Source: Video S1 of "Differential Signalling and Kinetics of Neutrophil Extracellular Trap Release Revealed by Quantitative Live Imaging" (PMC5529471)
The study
The authors isolate neutrophils from human blood, expose them to various stimuli, and use live imaging with semi-automatic image analysis to quantify NET release over time and tell it apart from other forms of cell death.

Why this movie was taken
It is part of the basic description of the assay. Neutrophils from healthy donors, seeded on poly-L-lysine, were challenged with viable opsonized Staphylococcus aureus (MOI 10) at 37 °C. Magenta is Hoechst 33342, loaded beforehand to stain nuclear DNA; green is Sytox Green, present in the medium, a DNA dye that does not cross an intact plasma membrane. Bacteria carry no stated label. Widefield imaging, 10x objective. The small yellow box at left is enlarged in the large yellow inset, which covers part of the field. Text labels and arrows in the inset were added by the authors. Clock at top right, apparently h:min, 00:00 to 04:05; 36 frames, so about 7 min apart if evenly spaced. Scale bars 50 µm (field) and 10 µm (inset).

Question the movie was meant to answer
What happens to the neutrophils and their DNA after exposure to live bacteria, when, and does it differ between cells?

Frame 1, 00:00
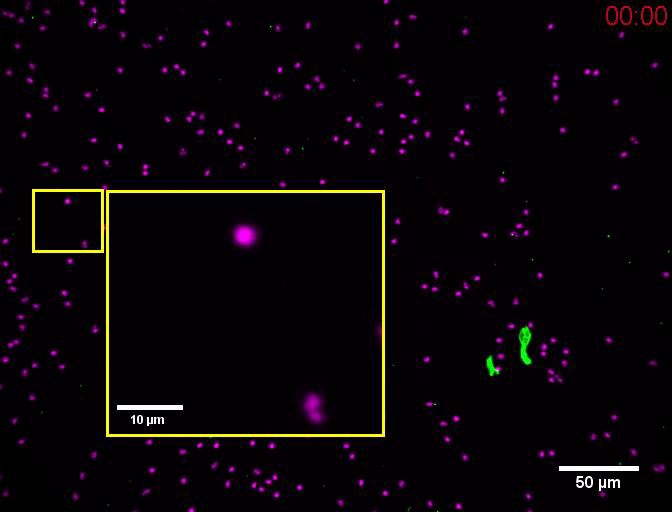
These are human neutrophils, short-lived phagocytes that engulf opsonized bacteria through Fc and complement receptors and kill them with reactive oxygen species and granule proteins. Their DNA is normally packed as condensed chromatin in a lobed nucleus. In other work, strong stimuli can make them decondense that chromatin and expel it, with granule proteins attached, as NETs; they can also die by apoptosis or by necrosis or lysis. The two DNA dyes help to separate these fates: preloaded Hoechst follows nuclear DNA, while Sytox reaches DNA only once the plasma membrane fails or the chromatin is outside. The experiment asks when live S. aureus pushes cells across that boundary, and whether all cells follow the same route.

At the start, nearly all the neutrophils are intact, with compact Hoechst-stained nuclei that exclude Sytox. In the enlarged pair, one nucleus is round and the other looks two-part, which fits nuclear lobes, although 10x barely resolves them. The cells are scattered, mostly singly. Two irregular Sytox-bright bodies, the longer over 20 µm, are already present, too early to be a likely response; they are probably DNA from cells damaged during isolation, or stained debris. Scattered Sytox specks could be dead bacteria or DNA fragments; live bacteria are unlabelled, so contact with neutrophils cannot be judged.

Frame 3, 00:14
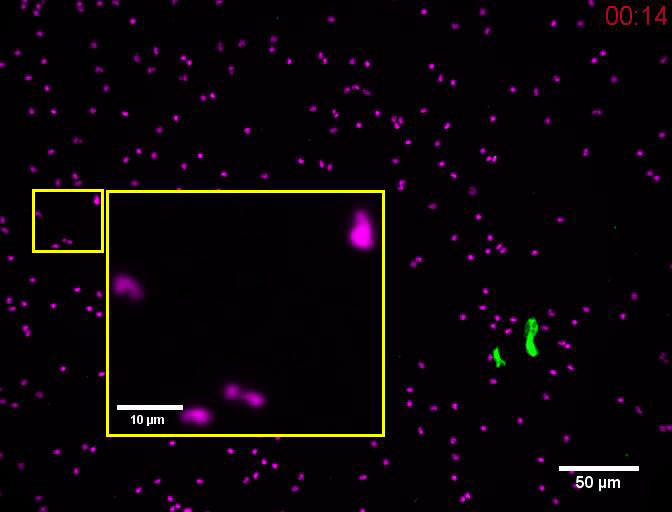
The neutrophils are now crawling, still alive and with their DNA contained. Their nuclei are rearranged across the field, while the two large Sytox-bright bodies shift together by only about 6 µm, so stage or fluid drift can explain only part of the movement. Cells have entered the enlarged area, which now holds four nuclei instead of two, though at 7 min sampling I cannot match them one to one. Several nuclei are bent or stretched, one into two lobes joined by a thin bridge, probably because the flexible, segmented nucleus deforms and turns as the cell crawls, rather than because chromatin is decondensing.

No neutrophil has clearly become Sytox-positive, so their membranes still hold. Most of the small Sytox specks seen at the start are gone. Roaming cells may have engulfed them, but drift, loss of focus or DNA degradation would look the same. Migration fits a search for opsonized prey, yet uptake of the unlabelled bacteria remains unseen.

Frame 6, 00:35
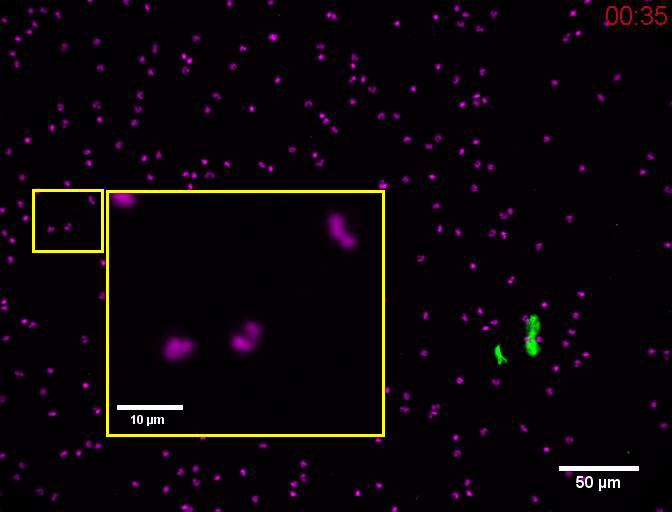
The neutrophils have largely stopped travelling and appear to be settling onto the coated surface, still alive. Typical displacements fall from about 6 µm per frame at 00:21 to about 2 µm by 00:35, and three nuclei in the enlarged area now move only about 1–2 µm per frame. Neutrophils in the authors' PMA and toxin-only movies also shift at first and settle within 10–20 min, so some of the early movement here may have been loosely attached cells settling rather than crawling toward bacteria.

The nuclei change shape while staying in place: rounded ones open into bent, two-part or C-shaped forms, and their peak Hoechst signal dims. The total Hoechst per nucleus falls only about 5%, so dye loss explains little; the same DNA now covers a wider projected area. Integrin-based adhesion and spreading probably flatten each cell and fan its lobes sideways, and slight chromatin loosening could add. The distinct lobes argue against full decondensation.

No neutrophil clearly gains Sytox, so membranes hold. A few nuclei now overlie the larger Sytox-bright body, perhaps in cells probing or engulfing this old DNA, although widefield overlap does not prove contact.

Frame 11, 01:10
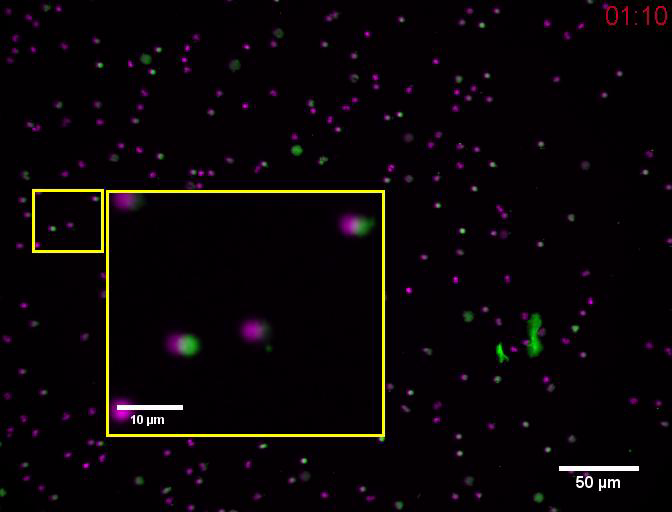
Neutrophil membranes are now failing across the field, and not in step. About a tenth of the nuclei have taken up Sytox by 00:49 and roughly half by 01:10. In the enlarged area, one nucleus rounds up and admits faint Sytox at 00:49, the upper right one follows at 00:56, and the middle one stays lobed until it rounds and shows a first trace of Sytox at 01:03. In each, lobes are lost at or just before dye entry, then Sytox brightens over successive frames as more dye binds the DNA. The constant sideways offset of Sytox from Hoechst is probably channel misalignment, not one-sided DNA release.

These nuclei stay compact, so their DNA is exposed but not expelled. Elsewhere, a few cells become diffuse Sytox-positive discs roughly 7 µm wide with little Hoechst, suggesting swollen, decondensing chromatin. S. aureus pore-forming leukocidins could cause the leakage: neutrophils given S. aureus toxins alone, in the authors' companion movie, also admit dye while their nuclei are compact. Loss of lobes does not decide it, because early NETosis removes them too (PMC6138659).

A Sytox-positive speck under 1 µm wide appears beside the still-intact middle cell at 00:42 and stays there, possibly a dead bacterium held on its surface. Many neutrophils still exclude Sytox, and a few still enter and leave the enlarged area.

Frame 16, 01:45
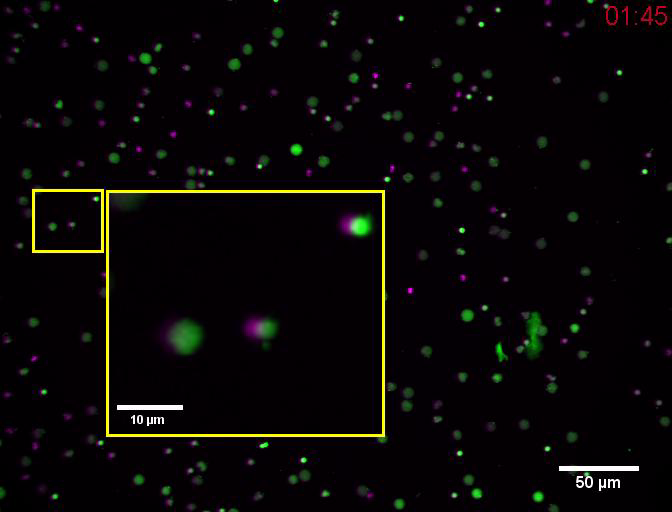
Neutrophil chromatin is now swelling after the membrane has failed, and in the left enlarged cell the change is abrupt. Its nucleus stays compact and Sytox-bright until 01:38, nearly 50 min after dye first entered, then by 01:45 widens from about 3.5 to 5–6 µm while Sytox dims and Hoechst almost vanishes. The same DNA spread through a larger volume would dim both dyes. Such a jump suggests that the nuclear envelope or another constraint gives way, perhaps after calcium-activated PAD4 or granule proteases have loosened the chromatin.

The cell at the upper left edge takes up Sytox and becomes a broad, faint disc by about 01:31, whereas the upper right nucleus stays compact and brightens, and the middle one gains Sytox only slowly. The diffuse discs I called a second route can therefore be a later stage of the compact Sytox-positive state. They now fill much of the field, but remain round, without clear NET fibres; some neutrophils still exclude Sytox.

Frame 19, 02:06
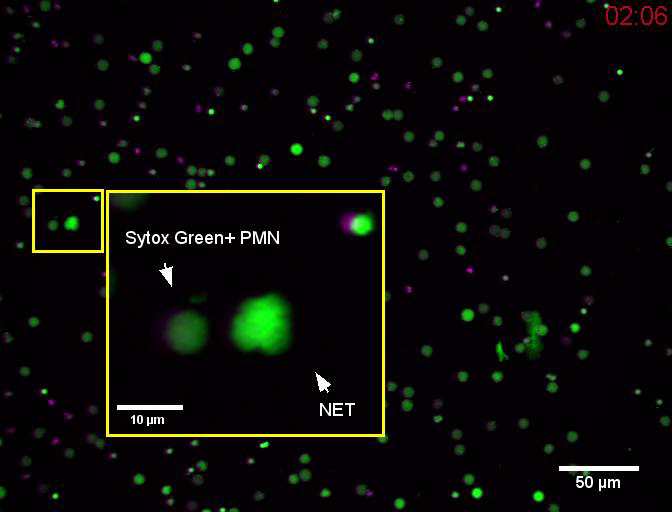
The middle neutrophil is now releasing its chromatin as a NET, while its left neighbour keeps its DNA confined. By 01:52 the middle nucleus has widened and lost much of its Hoechst signal; by 01:59 it has burst into a ragged cloud about 8 µm wide, which reaches about 9 µm and brightens further by 02:06. The left cell swells slightly to 6–6.5 µm, then holds its width as a dim, smooth disc, which the authors label only Sytox-positive.

Spreading alone should dim the DNA, as it did in the left cell, whose total Sytox barely changed while its nucleus swelled. In the middle cell the total instead rises more than tenfold from 01:45 to 02:06, so far more dye is binding, probably because loosened chromatin has lost its barrier to the medium; Sytox may also displace or quench the Hoechst there. This cell leaked slowly for nearly 50 min before it widened, suggesting small membrane lesions came first and a wider rupture later. That order differs from the authors' PMA movie, where chromatin often swells through cells that still exclude Sytox. The upper right nucleus stays compact, and most cells across the field remain round discs, so permeability and swelling do not by themselves predict NET release.

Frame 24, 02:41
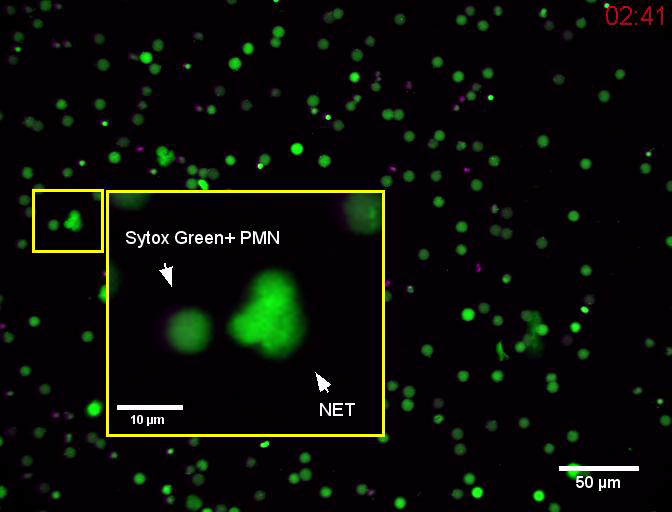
The released chromatin keeps spreading, but more slowly and unevenly, while most neighbouring neutrophils hold their DNA in round discs. The middle cell's NET grows from about 9 µm across to about 12 by 14 µm, pushing out blunt lobes. Its Sytox dims slightly at the end while its total levels off from 02:20, so dye binding may be nearly complete and further spreading thins the DNA; charge repulsion and histone loss or modification probably drive it, with membrane or cytoskeletal remnants perhaps shaping the lobes.

The upper right nucleus stays compact until 02:13, then by 02:20 swells and dims abruptly, reaching about 6 µm by 02:34. It thus repeats the left cell's transition, but about 80 min after first dye entry. The left disc barely widens, yet its total Sytox rises by nearly half.

Release is beginning elsewhere. Beside the lower left corner of the enlarged view, a faint disc seen at 02:27 brightens several-fold and widens to about 10 µm by 02:34. Above the view, a small Sytox-positive bud appears against a round disc at 02:20 and bursts into a bright, lobed cloud by 02:27, while the disc stays round and later brightens. Either the disc expels chromatin through one local opening, or an unseen neighbour releases it. Why only some cells open remains unclear.

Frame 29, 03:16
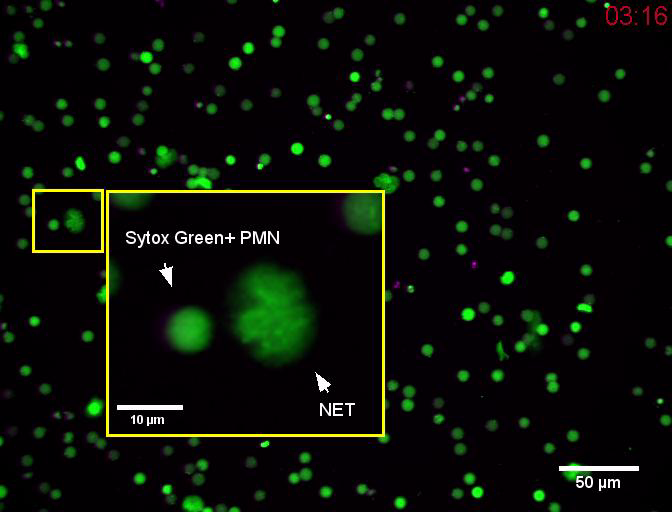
The middle neutrophil's NET is loosening further while staying next to its source. It grows only from about 12 by 14 to 13 by 16 µm over 35 min, its blunt lobes merge into a rounder, streaky cloud with a frayed edge, and its Sytox signal falls steadily. Total Sytox drops only about 13%, so diffusely spreading chromatin explains most of the dimming, with bleaching, dye redistribution or nuclease digestion adding the rest. The lobes' disappearance suggests any remnants shaping them were temporary constraints.

The left disc keeps its width but gradually brightens, so its DNA is probably still becoming more accessible to dye inside an intact boundary. Access and expulsion are thus separable.

Release continues in other cells, by more than one path. Just above the upper right corner of the enlarged view, a round disc becomes a lobed cloud within one 7 min interval, by 02:48, then widens to about 14 µm. Near the upper left edge of the field, a compact Sytox-positive nucleus spreads into a cloud from 02:55 without a visible disc stage. A few other compact nuclei swell into smooth round or elongated bodies that bind about as much Sytox as the clouds, perhaps opened chromatin still held together. Most discs remain closed, so the cells still differ in both timing and outcome.

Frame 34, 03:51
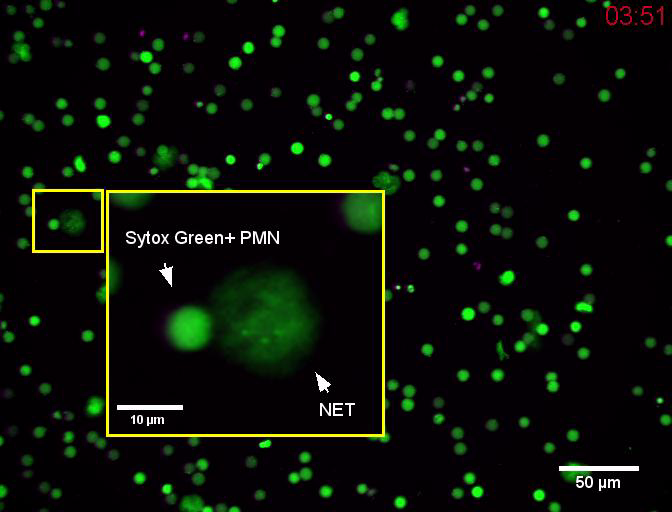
The middle neutrophil's NET is now spreading mainly toward its neighbour. It widens from about 13 to 16–17 µm while its length barely changes, so the cloud becomes nearly round and meets the left cell's disc in projection. Spreading alone no longer explains its dimming, because total Sytox also falls by about a fifth: DNA or bound dye is being lost. Bleaching, dye drawn off by newly exposed DNA, or nuclease digestion could do this. Staphylococcal nuclease can degrade NETs (PMC6849659), but it is not required, since some PMA-induced clouds in the authors' bacteria-free movie fade as well. Small bright puncta stand out as the cloud thins; they may be denser chromatin knots or dead, dye-permeable bacteria, which these frames cannot separate.

The left neutrophil stays about 7 µm wide and smooth-edged, and still brightens, so neighbouring chromatin does not visibly trigger its own release.

NET release nonetheless continues late: near the top of the field, a round disc becomes a bright, lobed cloud by about 03:37, while the older clouds fade and fray. Most neutrophils still hold their DNA in closed discs.

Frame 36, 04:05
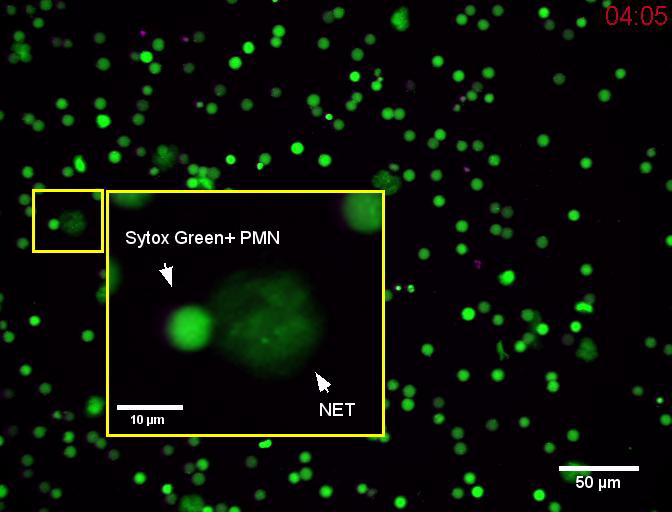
Neutrophils are still breaking open more than four hours in. Toward the right edge of the field, a disc about 8 µm wide, closed for over two hours, shows a faint bulge on one side at 03:58, then by 04:05 is a lobed chromatin cloud roughly 14 by 15 µm. Its boundary probably gave way locally first, then failed widely within one interval. The middle neutrophil's cloud took over an hour to reach that size, so expansion speed also differs between cells.

That older NET has almost stopped growing, at about 16–17 µm, but keeps losing some Sytox. Its chromatin may have relaxed fully or be held by adhesion to the charged poly-L-lysine. Most of its puncta blur, which fits loosening chromatin knots better than bacteria, though a focus change could do the same. The left disc keeps its width.

Most neutrophils end permeable but closed, a minority have released NETs, and a few Hoechst-stained nuclei still exclude Sytox. Without unstimulated cells here, the bacteria's share in these deaths remains unmeasured.

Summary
Neutrophils hunt and engulf opsonized bacteria, and can also die in ways that expose or expel their DNA. Here they were alive at first, with compact, Sytox-excluding nuclei that moved until about 00:28, then mostly held their places and opened into bent or two-part shapes by 00:35. From 00:49 membranes failed, in about half the cells by 01:10; nuclei in the enlarged area rounded, lost their lobes and admitted Sytox. Compact nuclei then swelled into smooth discs: the left cell at 01:45, the upper right one at 02:20. The middle cell widened by 01:52, burst into a cloud at 01:59 and spread to 16–17 µm by 03:51, dimming as its chromatin spread and some DNA or bound dye was lost. By 02:06 most cells were permeable discs and barely moved afterwards. A few opened later, one as late as 04:05. The usual order is leakage, chromatin swelling, then, in a minority, loss of the last boundary, though some nuclei released without a visible disc stage. Bacterial toxins, PAD4 and granule proteases may drive these steps, but none is visible.

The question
The movie answers this partly. It clearly shows when DNA becomes accessible and that cells differ: 00:35 shows intact lobed nuclei, 02:06 a closed Sytox-positive cell beside a NET, and 04:05 that neighbour still closed while the NET has spread. Entry times, compact-phase length and release times all vary, and a few nuclei still exclude Sytox at the end. Because discs can open late, a closed disc may be a different death or an unfinished release. The cause is not shown here: bacteria are unlabelled, there is no unstimulated control, and granule proteins, which would confirm NETs, are not stained. The authors' companion movies help: S. aureus toxins alone turn neutrophils into similar dim discs, none of which visibly opens, whereas heat-killed bacteria lead to bright clouds. Toxin damage is therefore a likely source of many closed discs here.

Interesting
First, leakage precedes swelling. In the enlarged area compact nuclei stay Sytox-positive for about 50–80 min before they swell, two of them abruptly; across the field the swelling is abrupt in some cells and gradual in many. In the authors' PMA movie, many nuclei instead swell while still excluding Sytox, as described for PMA elsewhere, where chromatin fills the cell before the membrane ruptures (PMC6138659). The difference in order is firm; that toxins cause the early leak is a guess. Toxin-deficient bacteria and labelled lamin B would test it.

Second, closed discs keep their width for long periods, yet some open within 7 min, even after four hours, and one bulges on one side first. In the authors' transmitted-light movie such discs match the cell outline, so a leaky plasma membrane or cortex probably holds the swollen chromatin until it ruptures. I am fairly sure of the late openings, less of the barrier. Membrane and actin markers, or gentle detergent, could test it.

Third, both Sytox-bright bodies present at the start lose about a quarter of their signal between 00:35 and 01:17, just as neutrophils begin to take up dye. A similar body in the bacteria-free PMA movie also fades when its cells take up dye, so shared dye is a likelier cause than staphylococcal nuclease. Only the larger body, which neutrophils settle on, loosens into a haze; the smaller keeps its outline. Contact with neutrophils may disperse old DNA, but two bodies are too few to be sure. Cell-free labelled DNA, with and without neutrophils, would separate these.

